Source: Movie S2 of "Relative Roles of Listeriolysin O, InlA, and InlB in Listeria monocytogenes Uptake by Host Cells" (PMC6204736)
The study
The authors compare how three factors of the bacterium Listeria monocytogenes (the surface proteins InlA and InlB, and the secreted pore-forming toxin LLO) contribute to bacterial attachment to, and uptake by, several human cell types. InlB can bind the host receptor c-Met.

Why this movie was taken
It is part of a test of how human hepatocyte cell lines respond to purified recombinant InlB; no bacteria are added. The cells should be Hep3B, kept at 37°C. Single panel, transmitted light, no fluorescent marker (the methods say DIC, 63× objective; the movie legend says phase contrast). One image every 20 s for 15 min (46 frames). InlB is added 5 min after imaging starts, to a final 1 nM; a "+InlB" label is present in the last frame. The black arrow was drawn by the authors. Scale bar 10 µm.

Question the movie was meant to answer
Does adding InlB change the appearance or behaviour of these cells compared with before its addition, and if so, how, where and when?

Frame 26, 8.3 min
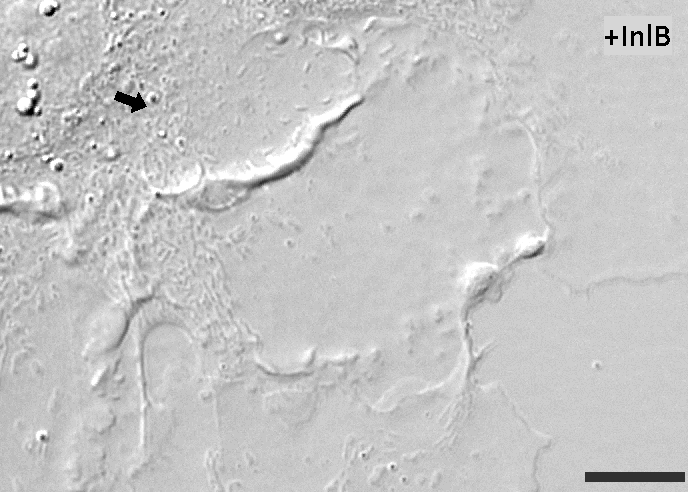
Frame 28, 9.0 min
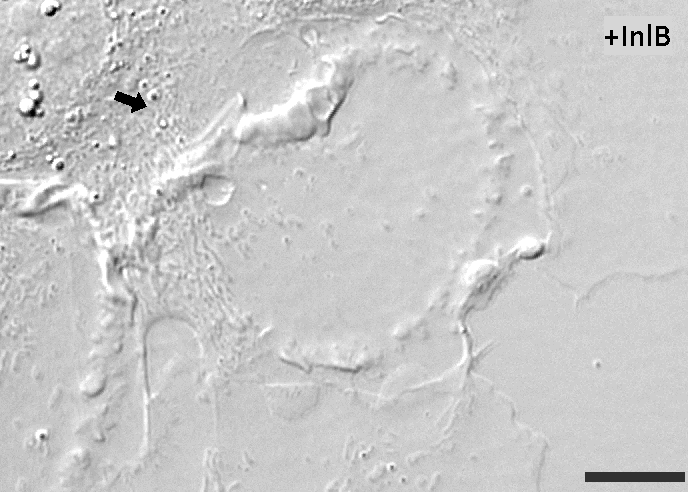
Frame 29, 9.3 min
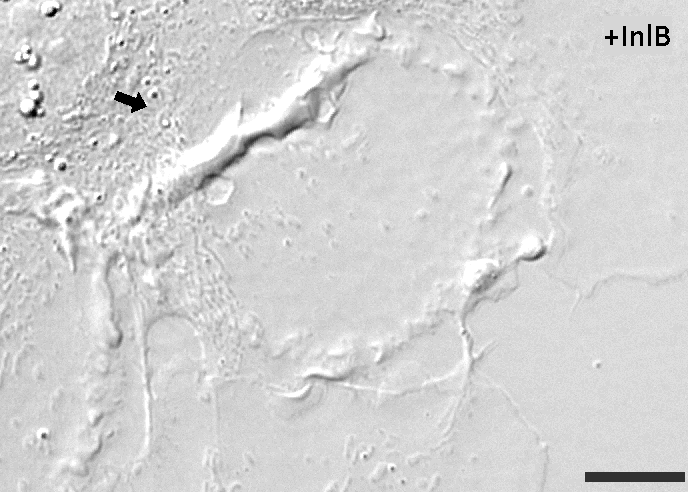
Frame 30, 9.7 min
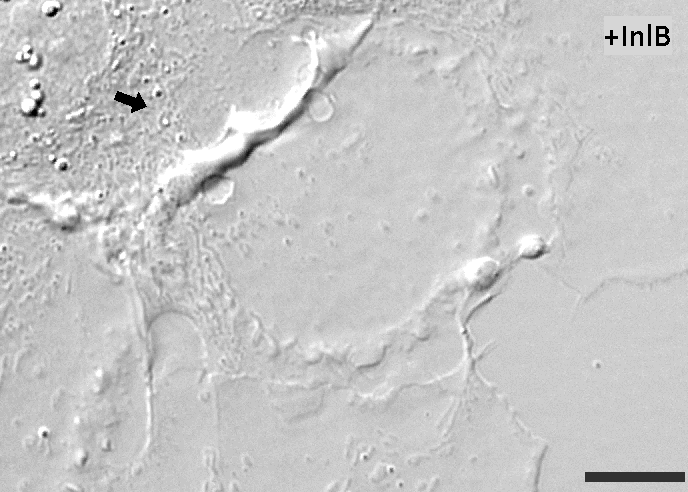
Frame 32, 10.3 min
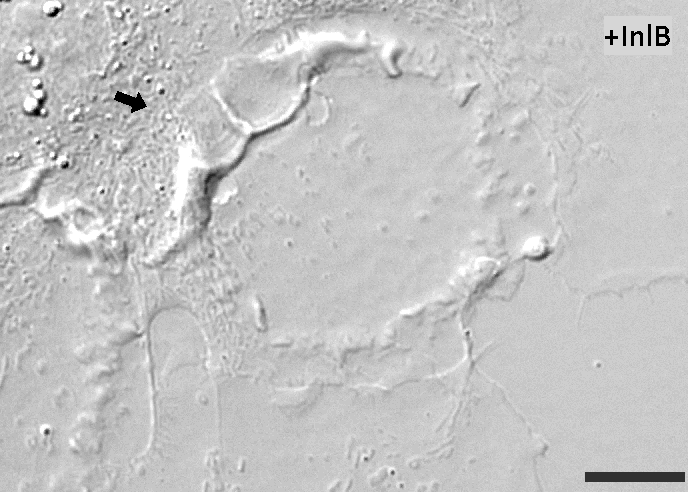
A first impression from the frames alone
A pocket about 3–4 µm wide is left by the early ruffle and stays in place for 7 min while walls pass over it. Seen: an oval pocket in the ridge at 8.0–8.3 min becomes a sharply rimmed body by 9.0 min. It stays in nearly the same place to 15.0 min, hidden only briefly, while the wall topples, moves outward, returns and crosses it (13.7 min). Its rim is shaded opposite to the raised folds. Known: macropinosomes usually move inward and shrink or fuse within minutes, and failed cups usually collapse. Inference: a pocket that does neither could be a sealed vesicle held in the thin lamella by lack of space or by cortical actin, or a stable surface pit separate from the ruffle that made it. The background mentions neither.

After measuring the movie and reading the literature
A ruffle leaves a lingering, dented membrane pocket
In one liver cancer cell that ruffled after a bacterial protein was added, one of two pockets left by the ruffle, about 3–4 µm across, stayed within about 1 µm of one spot for about six minutes while moving membrane walls passed over it, and the other vanished within about three minutes.

What cannot be tested comes first: nothing in this single-plane, unlabelled movie can show whether the pocket is sealed, what fills it, or what holds it in place. There is no movie without InlB, so its dependence on InlB is also unknown.

What is seen is one cell with two pockets. As the dorsal ruffle crosses the thin lamella, a ring about 5 × 3 µm sits inside the ridge at 8.0–8.3 min. When the ridge moves off, a sharply rimmed oval of about 3 µm lies there from 9.0 min, and a body is still there at 15.0 min, having wandered less than about 1 µm. It does not stay the same: it is notched by 10.7–11.3 min and two-lobed from 12.3 min.

The wall covers it at 11.7–12.0 min, and there frame-to-frame matching fails: it is no better than at a site where a pocket has gone. The shape just before (frame 34) matches the same site just after (frame 38) at 0.77, above every other place tested (0.60), but later shapes match it little better than chance. One continuing object is the better reading, not a proven one.

A second pocket 12 µm away, from the same ridge, is clear from 9.7 to 11.3 min and gone in the next frame. So 1 of 2 lingers. No pocket was seen before ruffling, although the template used would miss some forms.

With the wall away, pocket 1 is dark upper left and bright lower right, the reverse of the raised ridge and of a fat droplet. That fits a watery vesicle or a pit, and argues against a raised fold.

The dented, lingering form appears in 0 of 3 other movies. Ruffle-associated bodies appear in 2 of 3: three in PLC5, lasting about 3–4 min to the end, and one in HepG2 for under 2 min. They are round.

The likeliest explanation is a macropinosome flattened in thin cytoplasm. The nearest known work shows newly sealed macropinosomes squeezed in actin for about 40 s after HGF, which acts on the same receptor, with some then collapsing. What is left as new is duration: about 6 min without rounding or moving inward, in one object. An open pit would look the same.

The source paper reports ruffles only; its text, Fig. 4 and supplement show no such pocket. This is a single, clear example of a known kind of structure, worth a dye test and little more.

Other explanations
1. Open cup or surface pit, never sealed: about 25%. For: same shading, irregular outline, loss of pocket 2 in one interval. Against: cups that fail recede quickly in PMC8355319 and collapse in PMC8590015; pocket 1 survives wall passes. Not separable by DIC.
2. Flat sheet of toppled ruffle membrane on the lamella: about 10%. For: thin rim, internal seam, origin where a wall toppled. Against: rim shading reversed relative to the raised ridge.
3. Two structures in turn, exchanged at frames 36–37: about 10%. For: correlation gap, poor match of early shape to frames 39–43. Against: notch already present at frames 33–35; frame 34 to 38 match 0.77 against a maximum of 0.60 elsewhere.
4. Noise, drift or repeated frames: below 1%.

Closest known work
NEAREST: PMC8590015 (opened, passages): in HGF-treated RPE1 cells, newly sealed macropinosomes are irregular, squeezed and trapped in actin near the membrane during a marker phase of about 40 s, then round up; about 40% gain endosomal identity, and collapse precedes that step. Same: ligand of the same receptor, irregular body near a ruffle, one stays and one goes. What is left as new: one unrounded pocket lasting about 6 min under moving dorsal walls, with InlB, in a hepatocyte line; no markers.
PMC8355319 (opened, passages): with PI3K blocked, cups that look closed retract; macrophages.
PMC4689489 (opened, passages): ruffle to macropinosome by phase contrast, then an inward motile phase; no inward motion here.
PMC9264614 (opened, passages): Hep3B form circular dorsal ruffles to EGF and insulin; no lingering pocket in the passages read.
PMC4868309 (opened, passages): macropinosomes persist around entering Shigella; different setting.
Not opened (listing only): PMC8236918, PMC9203271, PMC7616836.

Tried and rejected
First rim-asymmetry measure mixed in the wall, and a bright/dark-spot search was spoiled by the drawn arrow; replaced by profiles along the shading axis at wall-free frames. In that run one main-movie droplet placement (frame 26) fell off target and gave the reverse sign; the spot chosen as a large PLC5 droplet did not show droplet shading in either run, so PLC5 polarity is compared only with pocket 1, not calibrated on a droplet there. A dipole at a second main-movie droplet was mixed (-0.7, +4.6). One template over all frames failed because the shape changes. Automatic rim positions and a fiducial spot jumped and are not used. A large right-hand drift patch reached 8 px, probably because moving ruffle edges enter it; small blank patches replaced it. Searches for trapped, flattened or stalled macropinosomes found no report of this exact persistence.

